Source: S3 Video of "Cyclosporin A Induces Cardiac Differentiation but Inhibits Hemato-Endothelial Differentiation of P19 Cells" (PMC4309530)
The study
The authors grow P19 cells, a mouse pluripotent stem cell line, as floating aggregates (embryoid bodies) with or without Cyclosporin A, 1% dimethyl sulfoxide (DMSO), or both. They then let the aggregates attach and test which cell types form, including heart muscle. DMSO is the usual agent for directing P19 cells towards heart muscle.

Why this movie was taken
It is the DMSO-only condition, to be compared with Cyclosporin A alone and with both together. Embryoid bodies were formed for 4 days in 1% DMSO in non-adhesive dishes, then moved to 6-well plates and cultured in medium with 20% serum; the movie is from day 16. It is a single transmitted-light view of living, unlabelled cells, taken with a digital camera on an inverted microscope; there are no fluorescent markers. The frame interval, playback speed and scale are not given, and no clock or scale bar is visible in the frames supplied. About half of the frames are repeats.

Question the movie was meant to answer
Does any part of the culture move by itself, and if so where, over how large an area, and with what pattern in time?

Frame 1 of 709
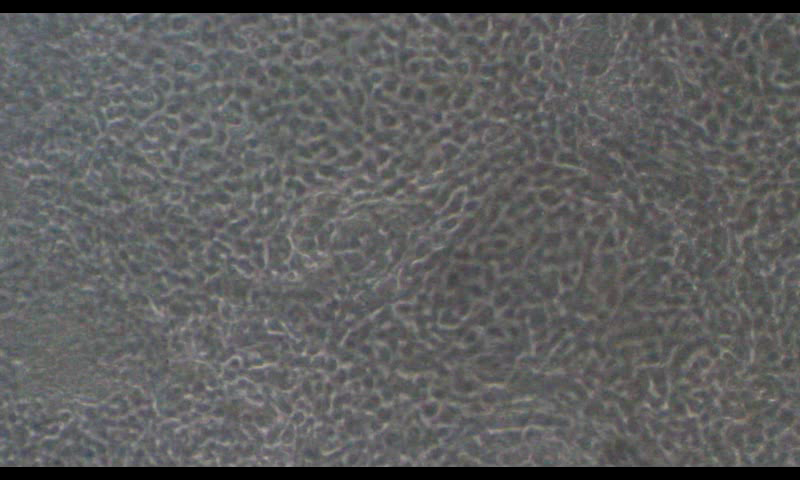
The P19 cells have spread from their attached embryoid bodies into a crowded, continuous culture, and by day 16 some may have become heart muscle. Small polygonal cells pack edge to edge across most of the field, their borders bright through refraction. Elongated cells run in curved bands around a rounded whorl near the centre, and the texture blurs in a few patches, probably where cells are piled in layers. These differences suggest a mixed population, but shape alone cannot identify cardiomyocytes among the epithelial-like, fibroblast-like or undifferentiated cells that such cultures can contain.

In other work, aggregation with DMSO pushes P19 cells through mesoderm towards cardiac fate. The resulting cardiomyocytes depolarise spontaneously, calcium enters and releases more from the sarcoplasmic reticulum, and actin–myosin sarcomeres shorten; gap junctions carry the excitation between neighbours, so a connected patch twitches together and tugs on passive cells around it.

The movie tests for that functional signature: repeated, local shortening and recoil, rather than slow crawling or drift of the whole field. One still frame cannot show whether any cell is contracting or at what phase, so it serves as the reference position for the sheet.

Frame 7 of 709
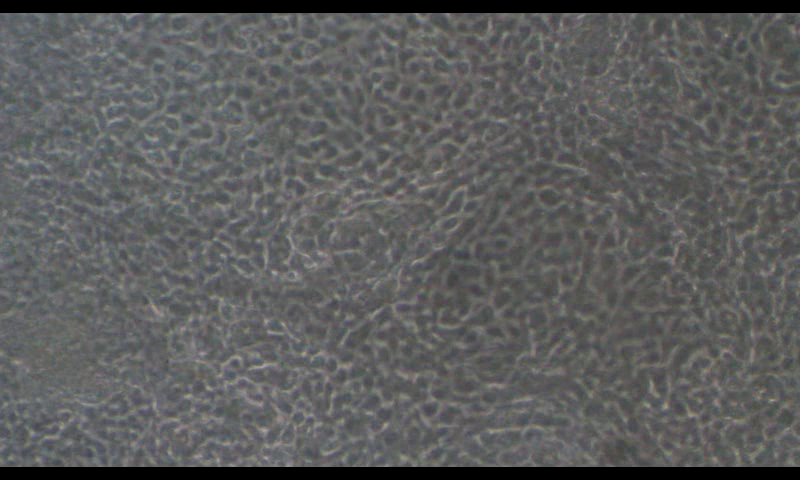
The culture holds still over these few frames, with no group of cells visibly shortening and recoiling. Around the central whorl, the elongated cells keep their spacing and curvature. In the crowded region to its right, bright cell borders and small refractile bodies keep their positions relative to their neighbours; the slight changes in border sharpness are no larger than frame-to-frame image noise.

This stillness does not rule out heart muscle. Between beats, cardiomyocytes pump calcium back into the sarcoplasmic reticulum and out of the cell, so their sarcomeres relax and a beating patch would look as quiet as the passive cells around it. The interval may simply fall within such a pause, or this area may lack cells with working contractile machinery. Because the frame interval is unknown and some frames are repeats, a longer stretch is needed to tell these apart.

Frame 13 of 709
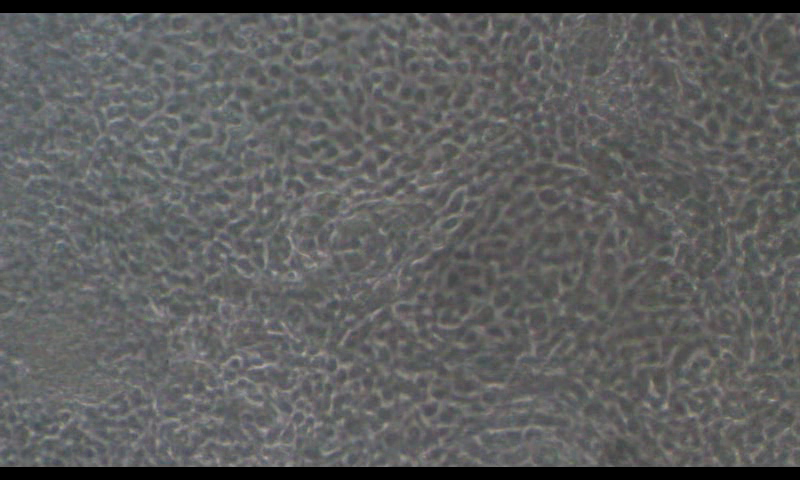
The culture remains mechanically quiet, and no connected group of cells shortens and recoils together. Between the central whorl and the crowded cells below it, where change was greatest, the branched cell borders, the small rounded cells and the oblique elongated cells all keep their shapes and spacing. Their borders sharpen and soften only slightly, without a consistent direction of pull. Contraction should instead draw neighbouring borders toward a common site and then release them.

If cardiomyocytes are present here, they are probably relaxed between beats, or their force is too weak to move the dense sheet visibly. Cells without working sarcomeres would look the same. The quiet stretch is now longer, but with an unknown frame interval and repeated frames it may still span only a fraction of one beat cycle, so it sets neither a beat rate nor a failure of DMSO to produce heart muscle.

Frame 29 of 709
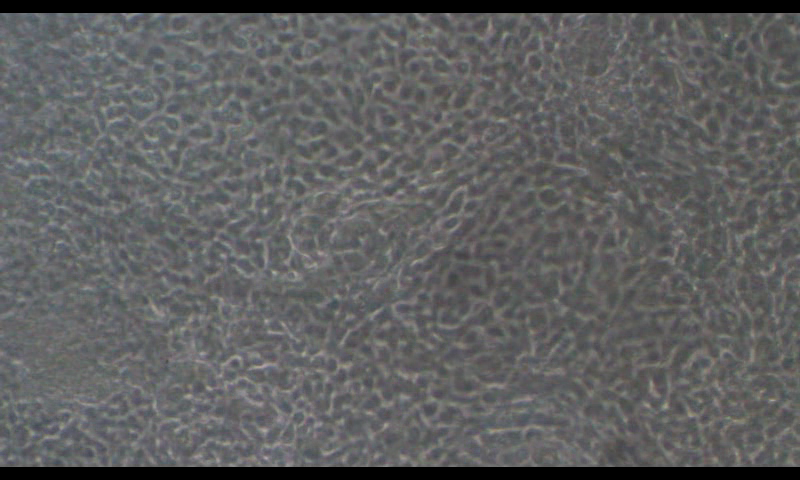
The whorl twitches once, early in this interval, and then rests: this is the first sign of contracting tissue in the culture. Its cells are relaxed at first, then within two frames, by frame 15, the branched left border moves inward with the small rounded cell beneath it, the elongated cells on the opposite edge are drawn in the other way, and the cells below are pulled up toward the whorl. By two frames later most of this has been undone, and the whorl holds its resting shape through the current view. The oblique border hardly shifts.

Opposite edges moving toward a shared site, then springing back, is what a coupled group of cardiomyocytes would produce: calcium rises, sarcomeres shorten together, then calcium is cleared and the stretched neighbours restore the shape. A focus change or a nudge to the dish should not pull opposite sides together while most of the sheet stays still. One twitch gives no rhythm, and calcium and voltage are inferred from other cardiomyocytes, not seen.

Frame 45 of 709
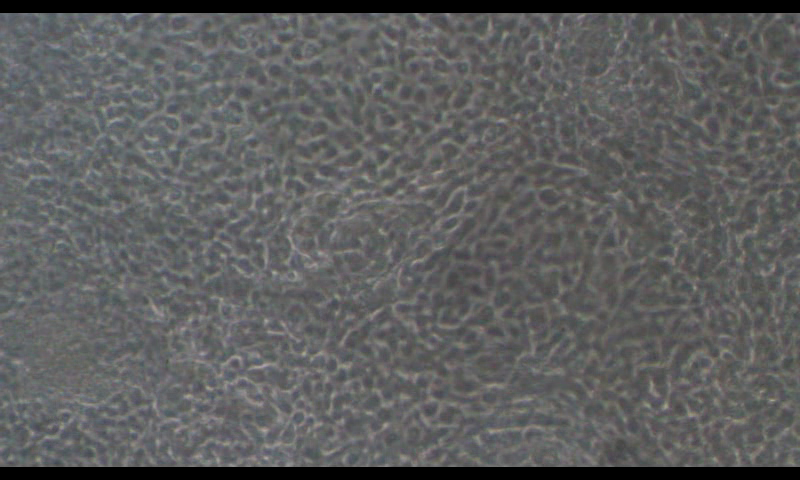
The whorl twitches a second time at the same site, at frame 39, about 24 frames after the first, so these cells beat repeatedly. Its borders again close inward from opposite sides within two frames and are almost back to rest two frames later, and the whorl is relaxed in the current view.

A second area joins in, well away from the whorl on the far side of the dark, crowded cells: cells there, and the elongated cells arching above those crowded cells, also jump and recover. The dark, crowded cells lying between hardly move. Two separated sites moving in the same beat, with nearly still tissue between them, are better explained by excitation reaching two groups of cardiomyocytes than by one group mechanically dragging the whole sheet. Gap junctions, either through the quiet cells or around them, are the probable link. The return to the same resting shape after each twitch shows no lasting contracture and no creep.

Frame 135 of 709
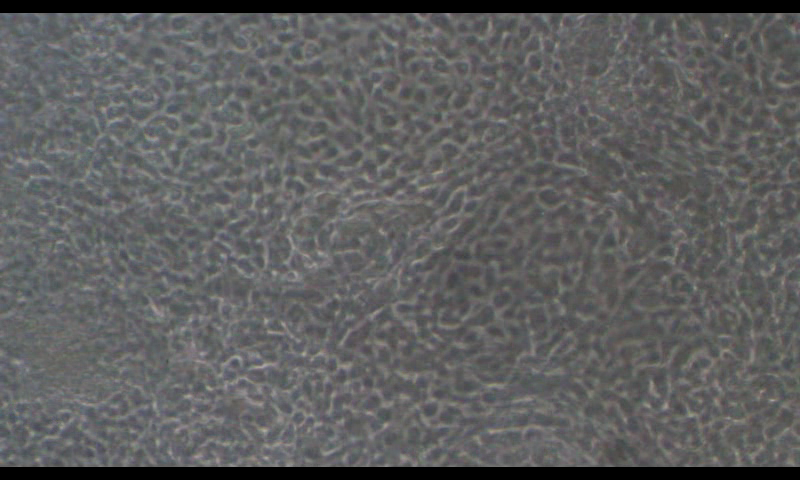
The whorl keeps beating, contracting four times in this stretch, at frames 61, 85, 107 and 129, and relaxing fully each time. The gaps are 22 to 24 frames, close to the previous one, so a regular rhythm is emerging. Each contraction is brief: the borders close inward within about two frames, recover most of the way in the next two to four, and stay at rest for most of the cycle. The current view falls in that rest.

The distant area beyond the dark, crowded cells follows the same rhythm. In the beats at 61 and 129 the whorl has already shortened while the distant area is still relaxed, and the distant area moves in the following image. Excitation therefore probably reaches the whorl first and spreads to the second group through coupled cells, although slower contraction there could add to the delay.

Such steady firing suggests that one dominant pacemaker region sets the pace for both areas, with slow diastolic depolarisation timing each beat, as in other P19-derived cardiomyocytes, whose action potentials resemble those of pacemaker cells (PMC7096375).

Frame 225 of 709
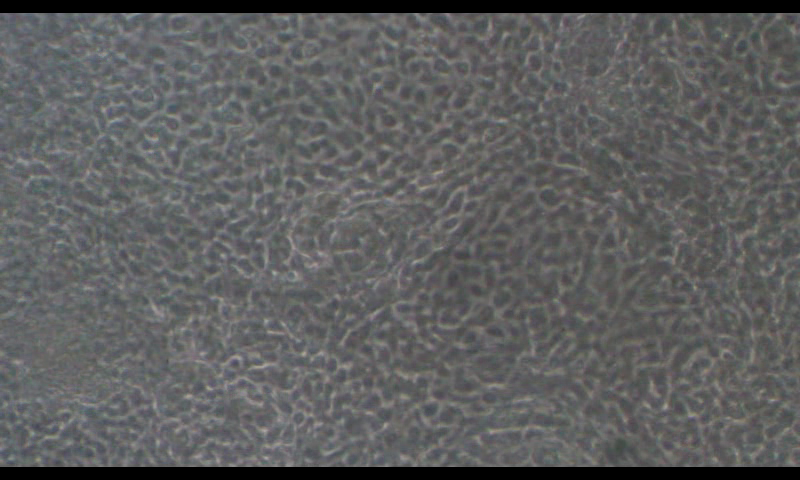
The culture continues its steady beat, with the whorl contracting at frames 153, 177, 199 and 221, again 22 to 24 frames apart. The current view comes four frames after a contraction, when the whorl has already regained its resting shape.

The pull is centred inside the whorl. Its left border moves inward, the elongated cells on its opposite edge come to meet it, the arcs above move down and the paired processes below move up. This pattern locates the strongest shortening in the whorl itself, while movement fades among the packed cells around it. The poorly resolved cells far to the left of the whorl stay in place, so those cells are probably non-contractile, immature or outside the excited network.

The distant second area beats along each time, and no beat is skipped. Reliable one-to-one following means that the coupling between the two groups is strong enough to carry every impulse, and that both recover excitability well before the next one.

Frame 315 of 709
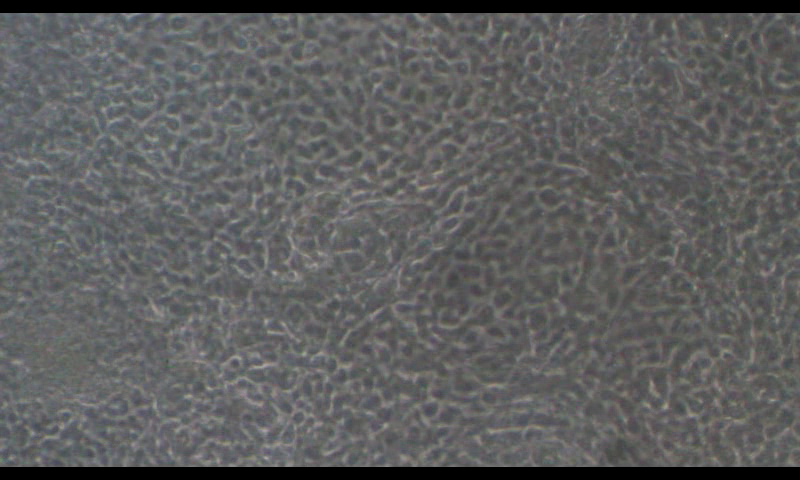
The whorl beats on without a pause, contracting near frames 241, 265, 287 and 311, and it is nearly back at rest in the current view. The gaps remain 20 to 24 frames, and images here separate the rhythm no more finely than two frames, so this spread may be mostly sampling.

The small rounded cell beneath the whorl and the paired processes below are carried along at each beat, whereas the oblique border hardly shifts. Cells close to the contracting site are therefore tugged through their adhesions, and the pull dies out over a short distance on some sides.

Near frames 241 and 287 the whorl is already shortened while the distant area beyond the dark, crowded cells has barely begun, and near 311 the whorl starts one image ahead of it. The repeated order supports spread of excitation from the whorl side to the distant area. The movie does not show where the impulse actually starts, because only movement is visible, and voltage is not.

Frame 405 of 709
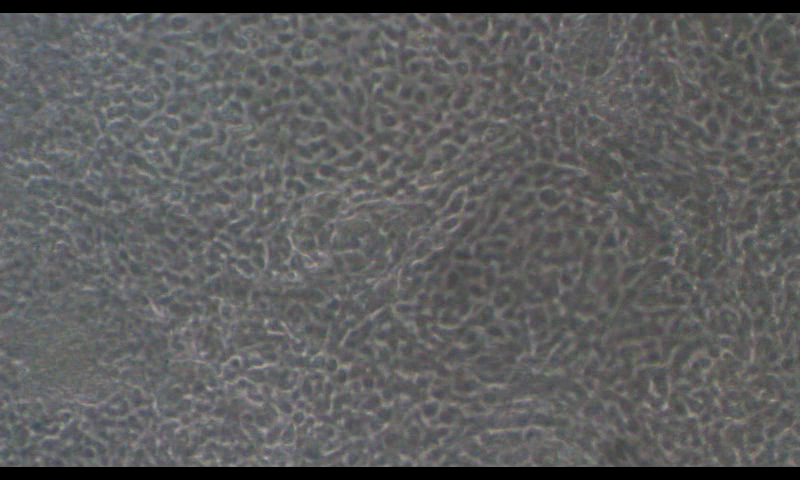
The rhythm holds: the whorl contracts at frames 333, 355, 375 and 397, 20 to 22 frames apart, and has relaxed again by the current view. The borders return to the same resting positions after every beat, so the tissue neither tires visibly nor builds up a lasting contracture.

The spacing is slightly shorter than in earlier stretches. The difference is about the size of the two-frame sampling step, so it may be a small quickening of the pacemaker or only rounding.

The distant area still follows every contraction, with the whorl leading at 333 and 397. Between them, the dark, crowded cells stay nearly still. Those cells may pass current without shortening, as poorly contractile or non-muscle cells can when joined by gap junctions, or the impulse may travel around them through the elongated cells arching above, which also move at each beat.

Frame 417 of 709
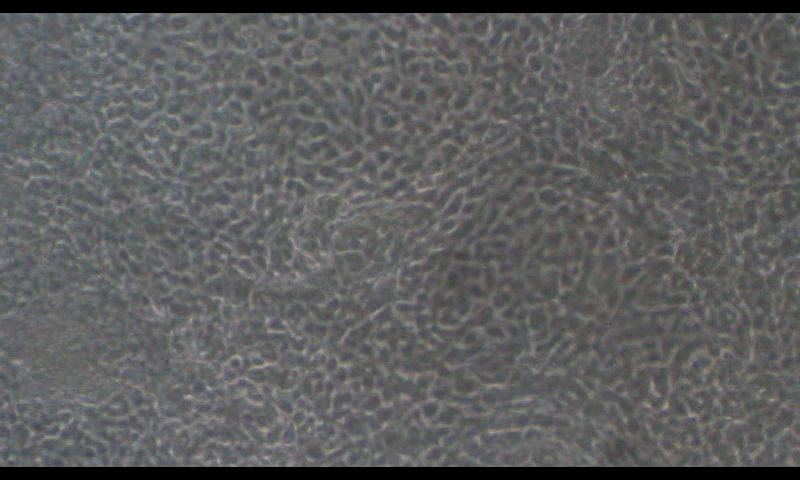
The whorl rests for most of this interval and then contracts again, on time, in the last step. The branched border on its left shifts inward, the short border inside it shortens and dims, the curved outlines above crowd together and the elongated cells on the opposite edge are drawn the other way. The paired processes below are tugged up toward it, by less than the whorl's own borders move, while the oblique border hardly shifts. The distant area beyond the dark, crowded cells moves in the same image.

This contraction comes about 20 frames after the previous one, in line with the established rhythm. Cardiomyocytes have probably fired together: calcium rises, cross-bridges form, sarcomeres shorten and attached neighbours are pulled in. The whole view is slightly softer, but softening alone would not move opposite borders toward each other. Recoil has not yet begun.

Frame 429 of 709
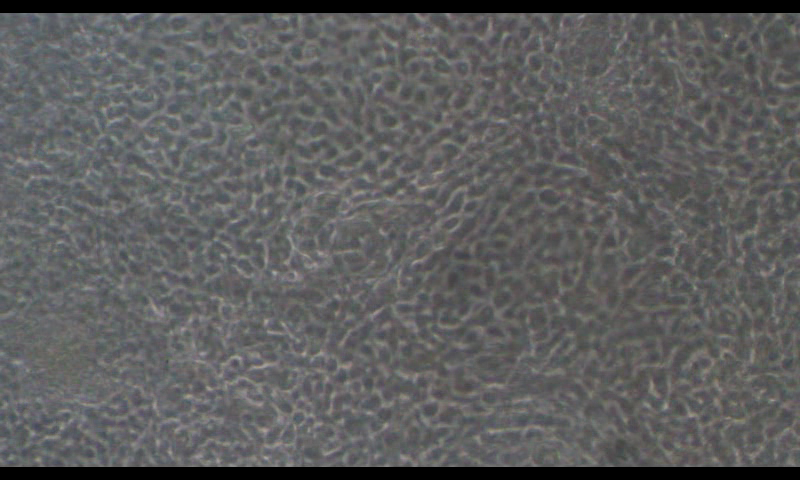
The whorl relaxes and returns to its resting shape. Most of the recovery happens in the first two frames: the short border inside it lengthens and sharpens, the curved outlines above separate, and the branched border on its left eases outward. The paired processes below slip back with it, and the whorl then holds still. The oblique border stays almost fixed, so a shift of the whole field does not explain the change.

Calcium is probably being pumped back into the sarcoplasmic reticulum and out of the cells, so cross-bridges detach and stretched neighbours pull the tissue back. Shortening and most of the recovery together take only a few frames, leaving the cells relaxed for roughly three-quarters of each cycle. This rest is the diastole in which the pacemaker cells probably depolarise slowly toward the next impulse, and no beat is missing, because the next one is not yet due.

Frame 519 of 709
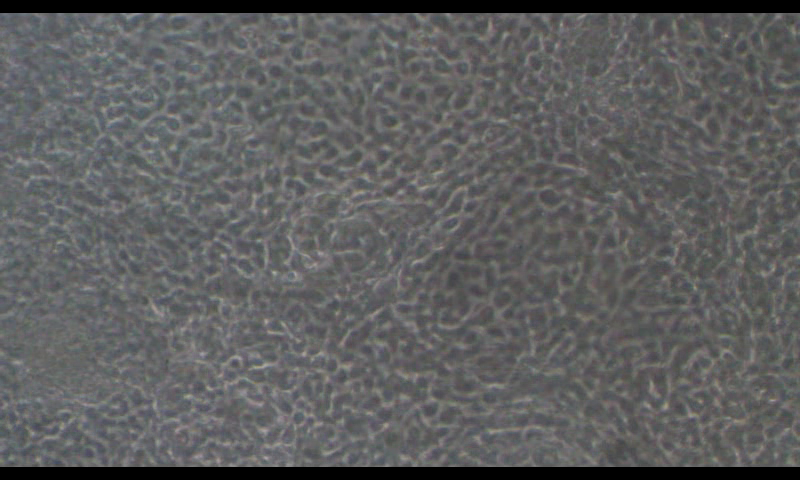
The culture keeps its steady beat: the whorl contracts at frames 437, 459, 483 and 507, 20 to 24 frames apart, and is at rest in the current view. No beat is skipped and the resting shape is the same after each.

The movement caught at 459, 483 and 507 looks smaller than at 437. Because each contraction lasts only about two to four frames, an image can fall on its rising or falling side rather than its peak, so this need not mean weaker muscle.

Near 459 and 483 the whorl has already moved when the distant area is still at rest, and the distant area follows in the next image. With these beats the order is the same as in earlier ones, and the reverse has not been seen. Excitation probably arrives at the whorl slightly before the distant group, through coupled cells. The delay is shorter than the spacing of independent images, so no conduction speed can be given.

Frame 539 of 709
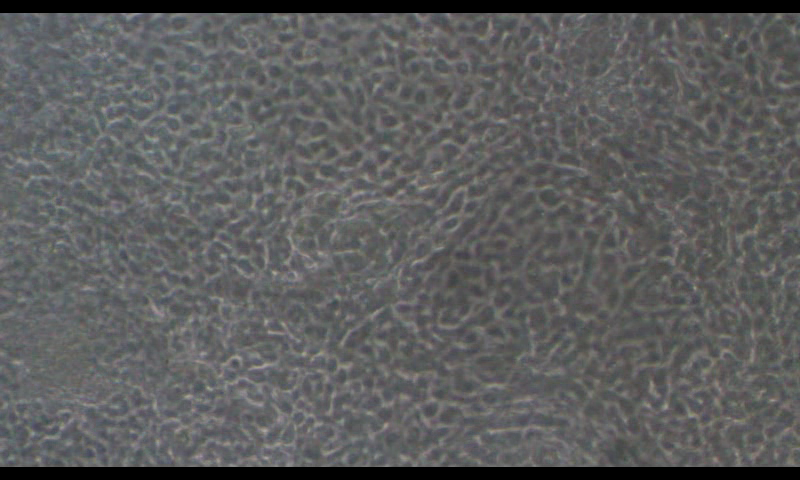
The whorl contracts once, at frame 527, about 20 frames after the previous beat, and has relaxed again by the current view. Within two frames its left border moves inward, the chain of elongated cells along its opposite edge moves to meet it, and the outlines above are drawn down; two frames later most of this has been undone. The outlines soften and sharpen along with the movement.

The contraction is among the strongest caught, so the cells have lost none of their force after more than twenty beats. Sarcoplasmic calcium stores are probably refilled fully between beats, since neither the strength nor the timing declines.

The distant area beyond the dark, crowded cells moves too, although its movement is spread over this image and the next, while most of the whorl's movement falls in the first. That again suggests a slightly later arrival there, or slower shortening and relaxation of that tissue.

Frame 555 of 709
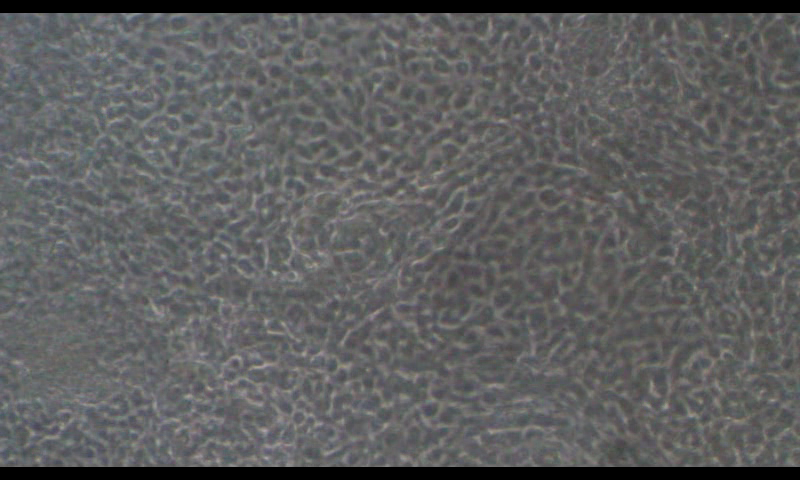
The whorl beats again, at frame 549, 22 frames after the last contraction, and is relaxed in the current view. Its left border and the small rounded cell below move inward together while the elongated cells on the opposite edge are pulled toward them, and the shape is largely restored two to four frames later. The paired processes below are drawn up and released; the oblique border hardly shifts.

The dark, crowded cells beside the whorl soften and sharpen but barely move, so they do not visibly shorten. On their far side the distant area does move in this beat. The culture therefore contains at least two contracting regions with non-contracting tissue between them, sharing one rhythm.

The whorl rests for most of the interval, which is the normal diastole between regular beats and not a failure of the pacemaker.

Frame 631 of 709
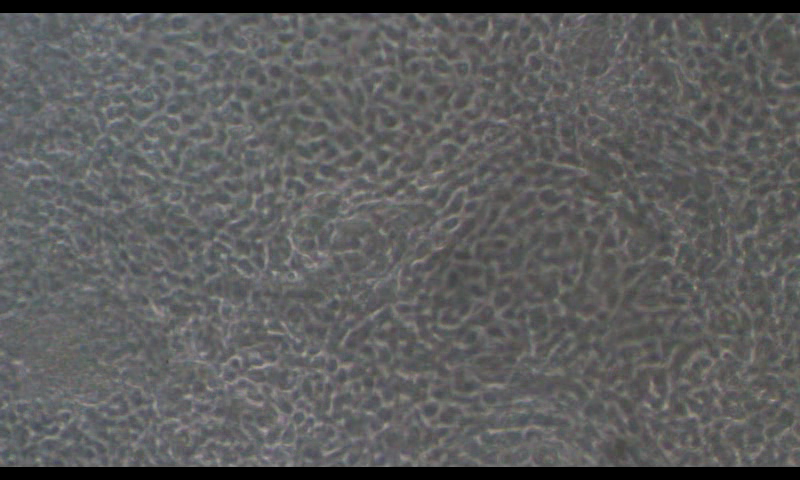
The whorl contracts three times in this stretch, near frames 573, 593 and 615, and is at rest in the current view. Each time its left border shifts inward with the small rounded cell beneath it, the outlines above blur together as they are drawn down, and the elongated cells on the opposite edge approach from the other side; the long oblique border keeps nearly the same position and angle. The gaps are 24, 20 and 22 frames, so the rhythm is unchanged.

Near 615 the whorl is already well shortened one image before the distant area moves, the same order as before. A stable order and a stable interval fit one dominant pacemaker region that captures both groups, since independent pacemakers would be expected to drift apart over this many beats.

The view softens at each contraction, including in tissue that does not move, so image quality contributes to the blur, but the displacement itself is local and directed.

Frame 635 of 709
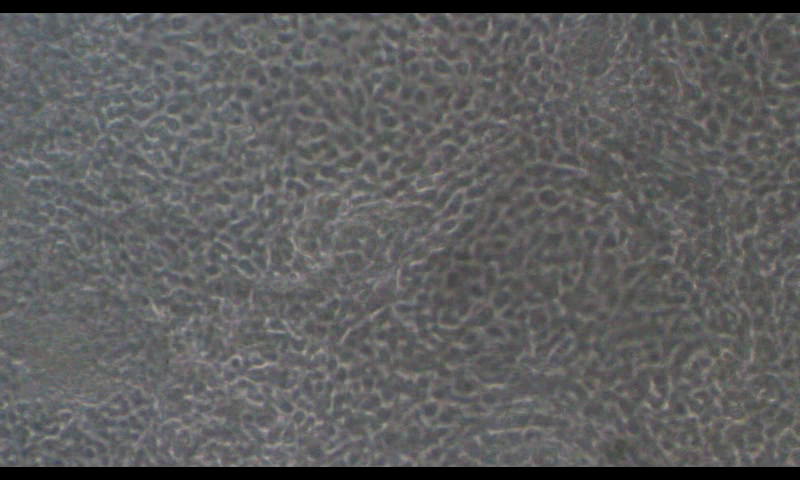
The whorl contracts again at the same site, about 20 frames after the previous beat, so the regular rhythm continues. Its cells still hold their resting shape just after the interval begins. By the current view the branched border on the left has shifted inward, the small rounded cell below it has moved the same way and lost its crisp outline, and the curved outlines above have crowded and blurred. The paired processes below are tugged up toward the whorl, and the oblique border shifts only slightly.

Calcium has probably risen and sarcomeres are pulling on attached neighbours; in the same image the distant area beyond the dark, crowded cells is shifting too. The whole change takes no more than two frames, much faster than crawling cells could deform the sheet. The view is slightly softer, as in other contracted views, and recoil has not yet been seen.

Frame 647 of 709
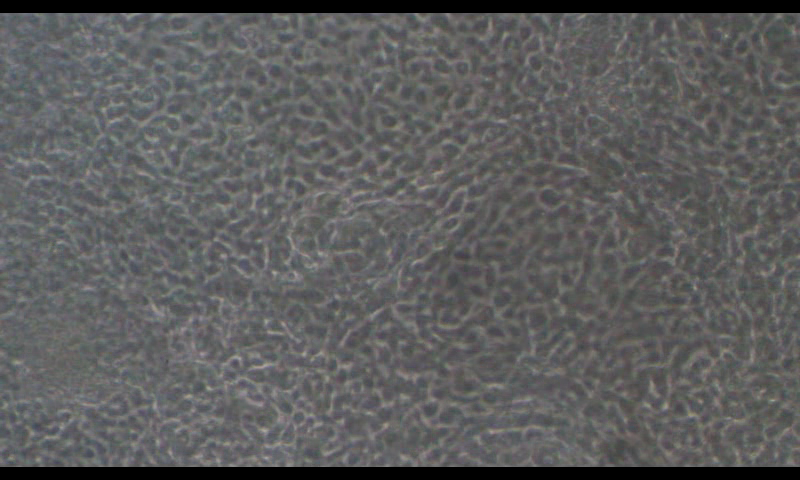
The whorl relaxes, completing the contraction that was at its height in the previous view. Its short inner border lengthens and sharpens, the small rounded cell below eases back and regains its crisp ring outline, and the curved outlines above separate. Most of this happens in the first two to four frames, and the cells then show no further deformation. The paired processes slip back with them, and the oblique border barely moves.

The course is the same as after earlier beats: prompt recoil, then rest. Cardiomyocytes are probably clearing calcium, so cross-bridges detach and stretched neighbours pull the tissue back. The whorl is now in diastole, about halfway to when the next beat would be due if the interval of roughly 22 frames holds. The return to the same resting position means the neighbouring cells store the pull elastically and are not dragged permanently.

